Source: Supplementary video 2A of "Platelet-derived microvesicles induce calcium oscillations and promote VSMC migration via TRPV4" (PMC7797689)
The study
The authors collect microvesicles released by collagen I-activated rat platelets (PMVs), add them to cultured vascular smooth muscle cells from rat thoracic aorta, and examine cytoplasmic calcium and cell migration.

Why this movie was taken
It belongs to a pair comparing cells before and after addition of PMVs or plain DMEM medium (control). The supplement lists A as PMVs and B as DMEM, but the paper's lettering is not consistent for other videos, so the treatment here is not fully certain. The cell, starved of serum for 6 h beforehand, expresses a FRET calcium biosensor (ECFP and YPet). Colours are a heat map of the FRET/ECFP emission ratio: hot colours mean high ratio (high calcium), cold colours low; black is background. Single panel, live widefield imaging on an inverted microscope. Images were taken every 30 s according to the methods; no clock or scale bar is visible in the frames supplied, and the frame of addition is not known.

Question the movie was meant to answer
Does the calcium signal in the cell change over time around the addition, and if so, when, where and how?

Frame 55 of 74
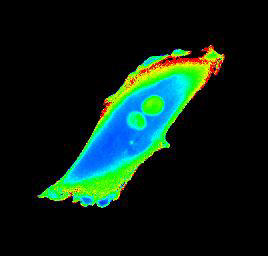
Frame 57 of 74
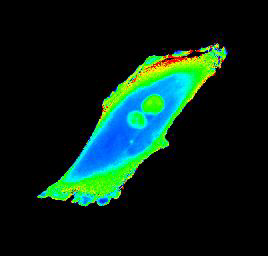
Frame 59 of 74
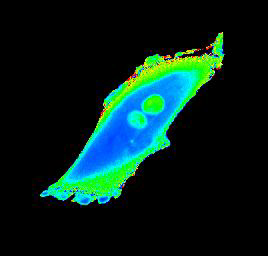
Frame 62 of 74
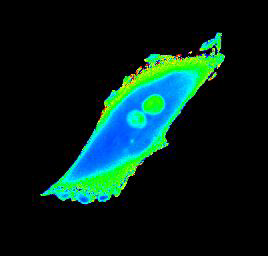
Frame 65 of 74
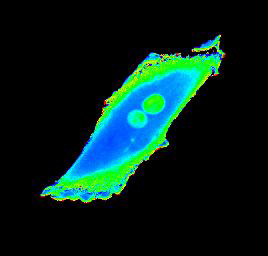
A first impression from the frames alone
File order may be rotated: frames 55-74 could be the baseline recorded before frames 1-54. Seen: at frame 55 both nuclei and the perinuclear spot sit displaced toward the lower end. Through frame 74 they creep back toward the upper end and finish close to their frame 1 positions. From frame 1 to 54 the nuclei drift further in much the same sense, away from where frame 55 puts them. The spot and the darker patch beside it are clear at frames 1-4 and 55-74 but faint or absent for much of the time between. The signal is quiet in frames 1-3 and 55-74 and swings only in frames 4-54. Nuclear ratio drifts down to frame 74 and is lower still at frame 1. Inference: the order 55-74, pause, 1-54 would turn several coincidences into one smooth history. A quiet baseline of about 20 frames would precede a pause (addition?), with the large rise coming on the fourth frame after restart. The apparent frame 55 calcium step would then be a splice, not a response. Concatenating segments by file name could cause this, but that is a guess. Against it: the edge speckle of frames 55-74 is absent at frame 1, the lower tip does not match exactly between frames 74 and 1, and refocusing or realignment at frame 55 could also restore the landmarks.

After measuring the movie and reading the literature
Calcium movie's last twenty frames probably came first
In this one movie the last 20 frames do not follow on from frame 54; they are a separate stretch that was probably filmed before frame 1, so the apparent calcium step at frame 55 is a join between recordings and not a cell response.

Two limits first. Timestamps and raw channel bleaching, which would settle the order, are not available. And the outline, one of the landmarks tested, does not favour the proposed order.

What is seen, in one movie of one cell, is a join. At 54/55 the outline, both nuclei, a perinuclear spot and the quality of the rim jump in a single frame. The outline step is 0.101 against a median of 0.025, and no other of the 73 steps exceeds 0.040. Registration leaves 0.076. A calcium transient would not do that.

Where does the 20-frame block belong? Internal landmarks drift slowly and serve as a rough clock. The nuclei are 7.8 px apart across 54->55 and 2.0 px across 74->1; about half or more of the larger gap is stage shift. The vector joining them, free of that shift, changes by 1.33 and 0.18 px. The spot is bright in 55-74 and 1-3 and faint in 11-54. Its distance from the nuclear midpoint falls from 28.9 to 28.1 px in 55-74 and from 27.2 to 25.1 px in 1-54: one decline if 55-74 came first.

Against this: registered outline is 0.061 for 54->1, 0.074 for 74->1 and 0.076 for 54->55. Nuclear patches of 1-3 resemble 52-54 (0.816) slightly more than 72-74 (0.794), and the nuclei of 72-74 are nearest frames 8-15. Vertical nuclear drift reverses between blocks and rim holes differ threefold. Some interval between 74 and 1 is therefore needed.

Of five sister movies opened, none has this exact layout. Two have blocks out of order: in 3A frames 80-90 fit before 11, and in 5A frame 100 runs into frame 1. Two contain pixel-identical repeats: 2B (82 = 10, 83-90 = 1-8) and 3C (22 pairs). In 4B only the last frame reverts. So misordering happens in this set, but that does not prove it here.

The passages read in the paper and supplement mention none of this. Fig 2D steps about 20 frames in, the length of this block, although 2B, 3C and 4B show about 11 frames before their change. Fig 2C labels this cell DMEM, so the video letters are swapped. Its three panels, 0 to ~500 s, look like frames 1-3 by eye, which fits neither order well; the rise at frame 4 (0.34 to 0.53) is not shown.

Verdict: the join is shown (0.97). That 55-74 came first is inferred (0.72); a pause in true file order is the main rival (0.22). That the block is the baseline, and why the file is so ordered, are untested. No new biology.

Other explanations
1) File order is true, with a pause after frame 54 and changed stage, focus and cell shape at restart: about 0.22. For: explains the join and rim quality without reordering; outline and nuclear patch give no support to 74->1; the mean DMEM trace has a late downward step at about 2370 s. Against: needs spot contrast, spot-to-nuclei distance and nuclear positions all to go back past their early values and then change in the opposite time sense. 
2) Pure refocus or stage shift in continuous time: about 0.04. For: a rigid shift of about 3-4 px is part of the jump. Against: mismatch stays 0.076 after registration and the inter-nuclear vector changes by 1.33 px. 
3) Real calcium or contraction event at frame 55: about 0.02. Against: outline, nuclei, spot and mask quality change together in one frame, with no return to the frame 54 shape in 20 frames.

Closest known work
PMC7797689 (source; opened, passages plus Figs 2, 3, 5): nearest paper. Same cell and experiment; reports neither the join nor the frame order. What is left as new is only a defect in this video file. 
PMC8481604 (opened by keyword): platelet microvesicles and the same cell type; no match for calcium or FRET. 
PMC13558592 and PMC12846185 (abstracts only): general detection of duplicated, inserted or deleted video frames by frame difference and similar measures; same logic, not microscopy and not this paper. 
The search for a correction to the source returned none, which covers only the open part of PubMed Central.

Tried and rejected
- Outline as an order test: not in favour (54->1 0.061, 74->1 0.074, 54->55 0.076). 
- Nuclear-patch correlation: not decisive, slightly against. 
- Interior texture correlation: dominated by frame noise and calcium level. 
- First spot tracker locked onto the cell rim; replaced by one tied to the lower nucleus. 
- Side bump as a stage reference: noise 1.0-1.2 px, too coarse; its nuclear gaps were 4.66 (54->55), 2.23 (74->1) and 2.38 px (54->1). 
- Core noise as a bleaching clock: 0.0065-0.0108, no time order. 
- Exact duplicates in the main movie: none; the same test found 9 pairs in 2B and 22 in 3C.
- Withdrawn from my first draft: that copied frames explain 2B's return to baseline. Its proxy is already 0.38 at frame 81, before the copied run 82-90.

